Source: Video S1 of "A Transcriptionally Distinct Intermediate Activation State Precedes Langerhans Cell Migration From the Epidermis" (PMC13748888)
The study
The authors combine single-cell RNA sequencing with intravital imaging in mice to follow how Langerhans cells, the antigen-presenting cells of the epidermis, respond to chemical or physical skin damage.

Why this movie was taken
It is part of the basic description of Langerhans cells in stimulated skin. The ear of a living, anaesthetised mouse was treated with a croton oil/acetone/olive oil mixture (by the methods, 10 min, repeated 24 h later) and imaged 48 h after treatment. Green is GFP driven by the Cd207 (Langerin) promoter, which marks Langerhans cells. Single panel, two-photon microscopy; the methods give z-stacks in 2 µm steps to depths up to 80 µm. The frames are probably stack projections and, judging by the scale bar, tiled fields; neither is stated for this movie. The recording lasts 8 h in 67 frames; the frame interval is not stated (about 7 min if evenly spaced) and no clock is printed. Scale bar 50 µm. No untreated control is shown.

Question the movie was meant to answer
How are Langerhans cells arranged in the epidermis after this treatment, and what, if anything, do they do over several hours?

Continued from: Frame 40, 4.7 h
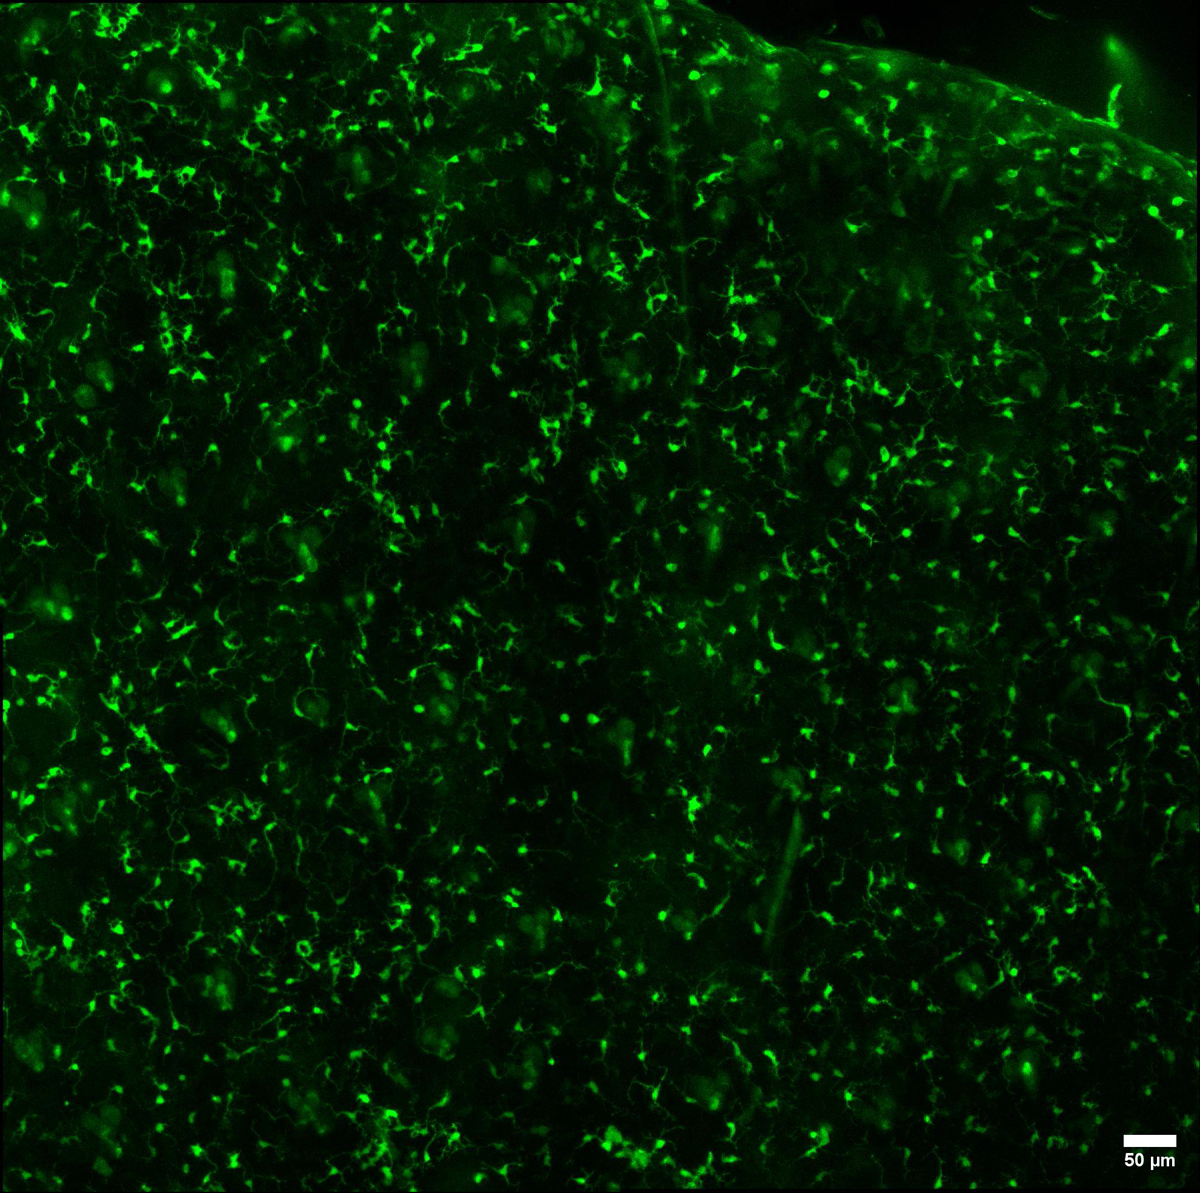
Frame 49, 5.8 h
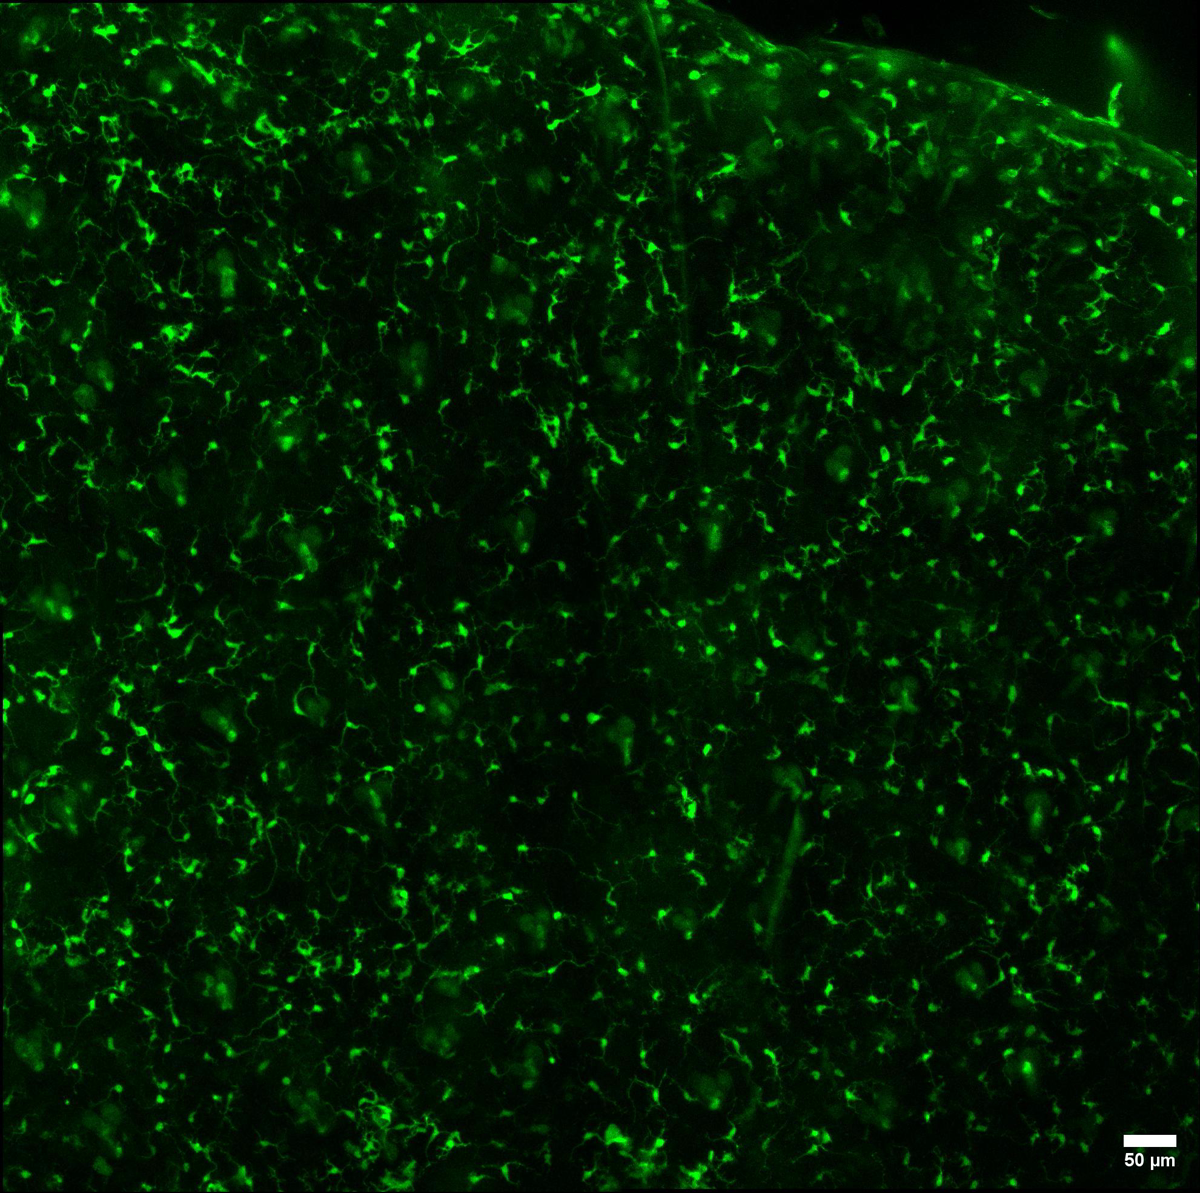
A Langerhans cell is moving into the sparse patch along its own leading process. From about 4.8 h a cell on the patch's hair-shaft side extends a long, thin process into the gap, and by 5.6 h its tip lies roughly 60 µm ahead. By 5.8 h the once compact body has stretched out along that path, its centre about 25 µm forward. This is relocation, not only dendrite coverage, and a body drawn after a leading process is how many cells squeeze through packed epithelium. On the margin side, cells lower a thin branched arm into the gap, and the earlier crawling cell advances again. The long arm from the cell below the patch is still held.

Below the patch, cells and processes align into a more continuous diagonal strand, and farther from the ear margin a row of cells interlocks its curved arms. Near the large hair shaft a many-armed cell draws into a narrower body. Extension and retraction thus still run side by side.

The ring left of the chain, closed through about 5.3 h, has merged into its neighbours by 5.8 h, so even the most stable ring was not permanent. In the central pair, one cell stays smooth and round but is dimmer, while the other keeps its arm. I still see no collective migration or general loss.

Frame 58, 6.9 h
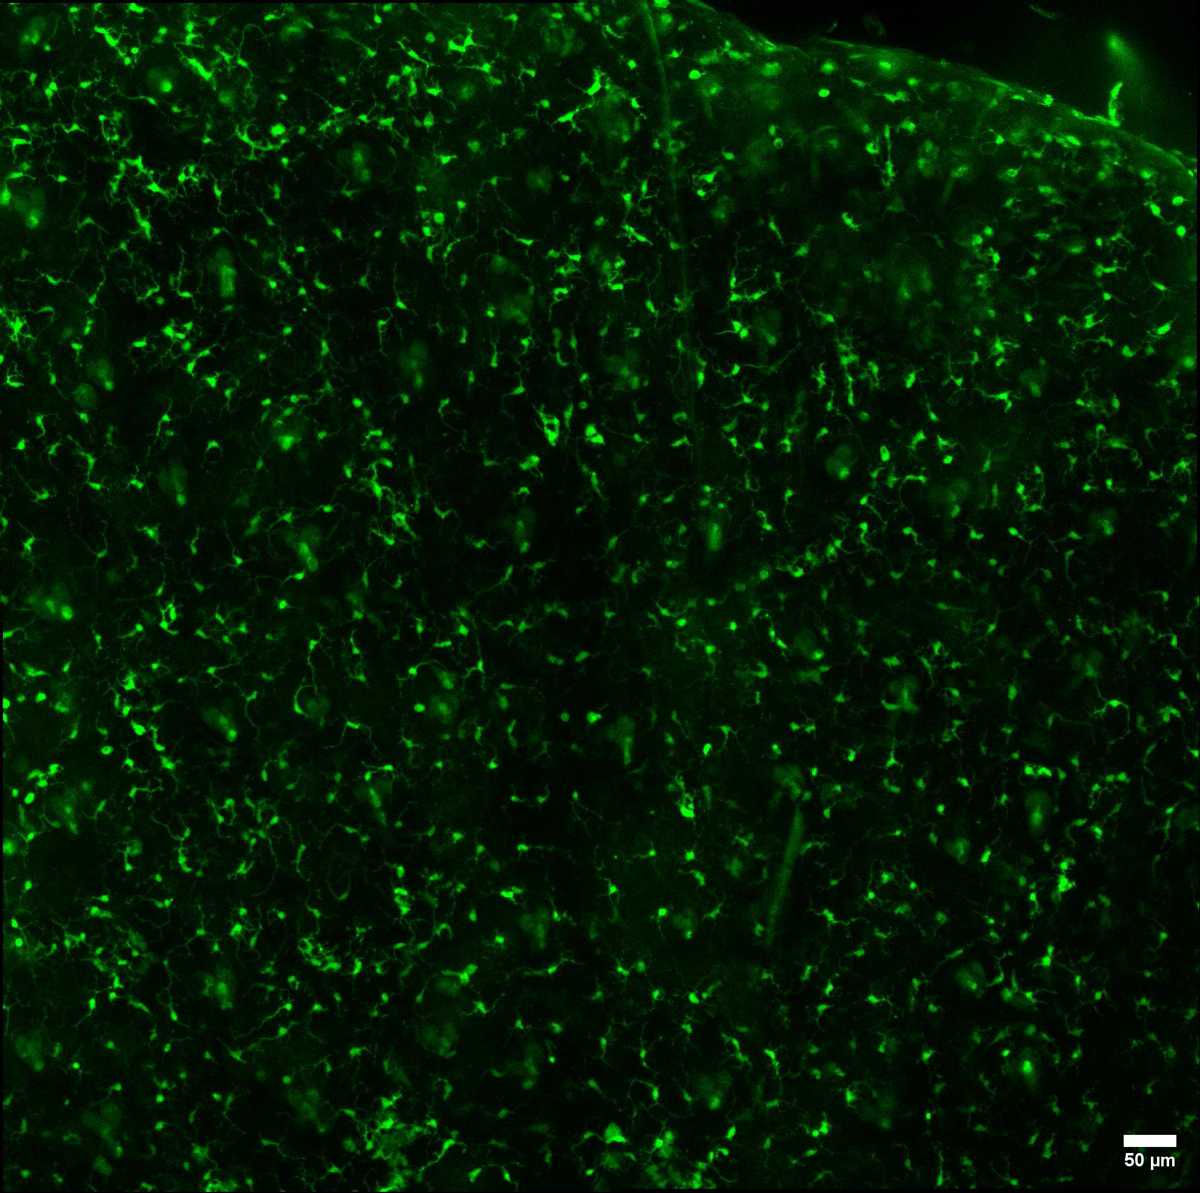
Langerhans cell bodies now follow their processes into the sparse patch. The cell on its hair-shaft side slides along its leading process, rounds up about 40 µm from its start by 6.8 h and points a new short process onward. On the margin side, a body moves roughly 25 µm down the thin arm lowered earlier. The long process therefore disappeared because its cell moved along it. A few cells are recolonising the gap from its edges, although they may simply be wandering, as other scattered cells do.

Elsewhere cells trade spread for compact shapes. In the chain between the follicles left of centre, already armed at 5.8 h, one body opens into a ring by about 6.5 h and another stretches out. A tight group nearer the upper left margin loosens into finer branches. The reverse happens toward the long thin hair: elongated, branching cells draw in from about 6.3 h, leaving a cup around a dark centre beside a compact neighbour by 6.8 h, and strands farther up the hair shorten into a knot.

The strand just below the patch has broken into separate arms, while the row of cells beyond it knits into a nearly continuous strand. Neighbouring groups so close together can hardly be following one tissue-wide signal; contacts or local cues probably set each cell's state. One curved process still hugs a follicle, and I see no mass departure.

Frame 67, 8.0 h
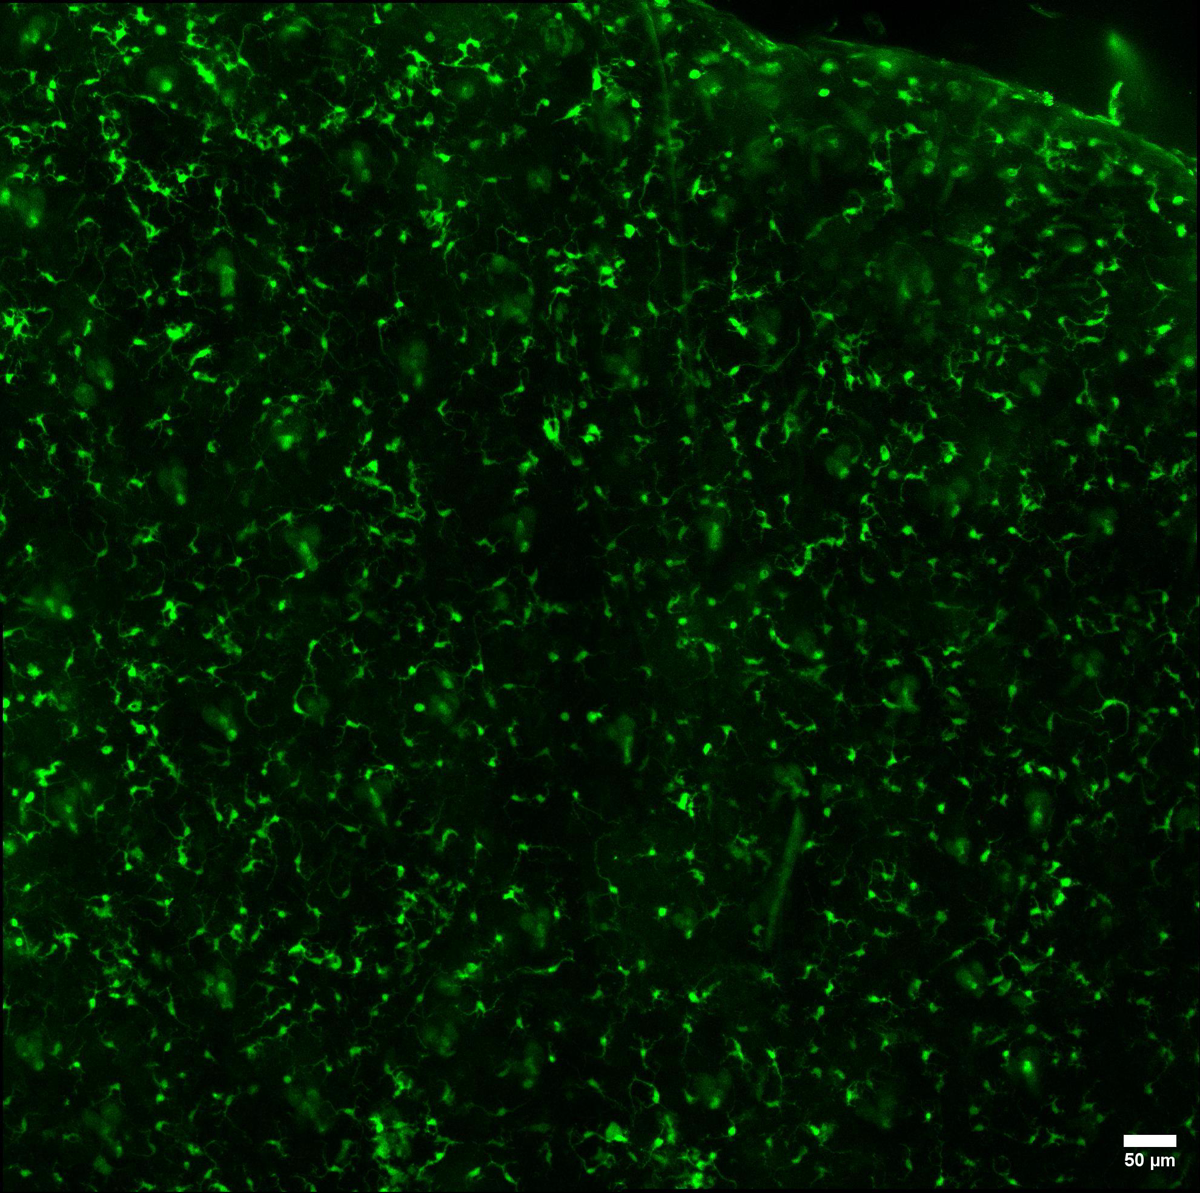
The Langerhans cells end the recording mostly in place, with a minority that has relocated. Of roughly 900 bodies detected at the start, 556 could be followed throughout: half finish within 5 µm of where they began and three quarters within 10 µm, but 45 (8%) have moved more than 20 µm and one about 80 µm, with no common direction. Such slow crawling between keratinocytes differs from a tissue-wide exodus.

The sparse patch shows what this can achieve. The cell from its hair-shaft side stretches again from about 7.0 h and now lies some 60 µm from its start, close to the cell that crawled in from the margin side. Two further bodies have come down from the margin, turning a narrow, bead-like column into a branched group. The gap is still thin but has gained several bodies.

The cup left of the long thin hair keeps its dark centre for over an hour, so some ring-like shapes outlast others. A compact cell on the other side of that hair opens into a ring by 7.5 h, then loosens. The curved process still hugs its follicle, and one of the central pair stays round.

Over 8 h I see no mass exit, although single departures could be missed. Without an untreated control, how much of this motility irritation causes remains open.

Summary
Langerhans cells form a network of antigen-presenting cells in the epidermis, extending dendrites among keratinocytes, probably through actin turnover. At 0.0 h, 48 h after irritation, the Langerin-GFP cells are dense but uneven: branched, elongated and rounded cells mix, with clusters and a sparse patch near the ear margin. Over 8 h most bodies hold their places relative to the follicles while dendrites change. Around 1.0 to 1.6 h a compact cell below the sparse patch re-extends its arms, so compaction can be reversible. A chain between follicles breaks into separate bodies by 2.5 h. Rings form around dark centres and last from about half an hour to nearly five hours. A minority of cells crawl: one moves about 50 µm into the sparse patch from its margin side by 4.7 h, and from 4.8 h another on the hair-shaft side extends a process into the gap, then draws its body after it, about 60 µm by 8.0 h. Between 6.2 and 6.9 h neighbouring groups spread and contract in opposite directions. At 8.0 h the network remains dense.

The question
The movie answers this partly. The cells form a dense, irregular network with clusters, follicle-hugging processes and a persistent sparse patch. Their dendrites extend and retract and groups spread or tighten. Of roughly 900 bodies detected at the start, 556 could be followed throughout; half end within 5 µm of their start, while 8% travel more than 20 µm without a common direction. The bodies that could not be followed may include faster cells. The number detected falls by only about 6% as the signal dims, so there is no mass exit, but single departures could be missed and some shape changes may reflect depth shifts. In untreated mouse ear, other work found Langerhans cells sessile with almost immobile dendrites, and no lateral movement 2 to 8 h after systemic LPS [PMC2583051]. The activity here looks greater, but with another reporter and protocol, and without an untreated ear, the movie cannot say which features croton oil caused.

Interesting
1. Langerhans cells form rings around dark centres with very different lifetimes: about 3.4 to 4.0 h beyond the large hair shaft, but about 0.5 to 5.3 h left of the chain. They may wrap dying keratinocytes or debris, or dendrites may overlap in projection. I am confident of the shapes, not of uptake. Labelling keratinocytes and cell death, and inspecting single optical sections, would test this.

2. Several cells enter the sparse patch from different sides, at least two with a leading process first and the body following. They may sense unoccupied epidermis, perhaps through lost contact with neighbours or a chemokine, or may simply wander, since cells elsewhere crawl as far. I am confident of the movement, but not that it is directed. Ablating a small patch and tracking the surrounding cells, with an untreated control, would distinguish these.

3. Two compact cells near the centre lie side by side and stay put for 8 h. One is smooth and armless and dims to about half its brightness; the other starts with an arbor toward the neighbouring follicle and slowly loses most of it. They may be dying, dormant or held by the follicle. My confidence in the shapes is high, in the cause low; a viability dye and follicle label would test it.

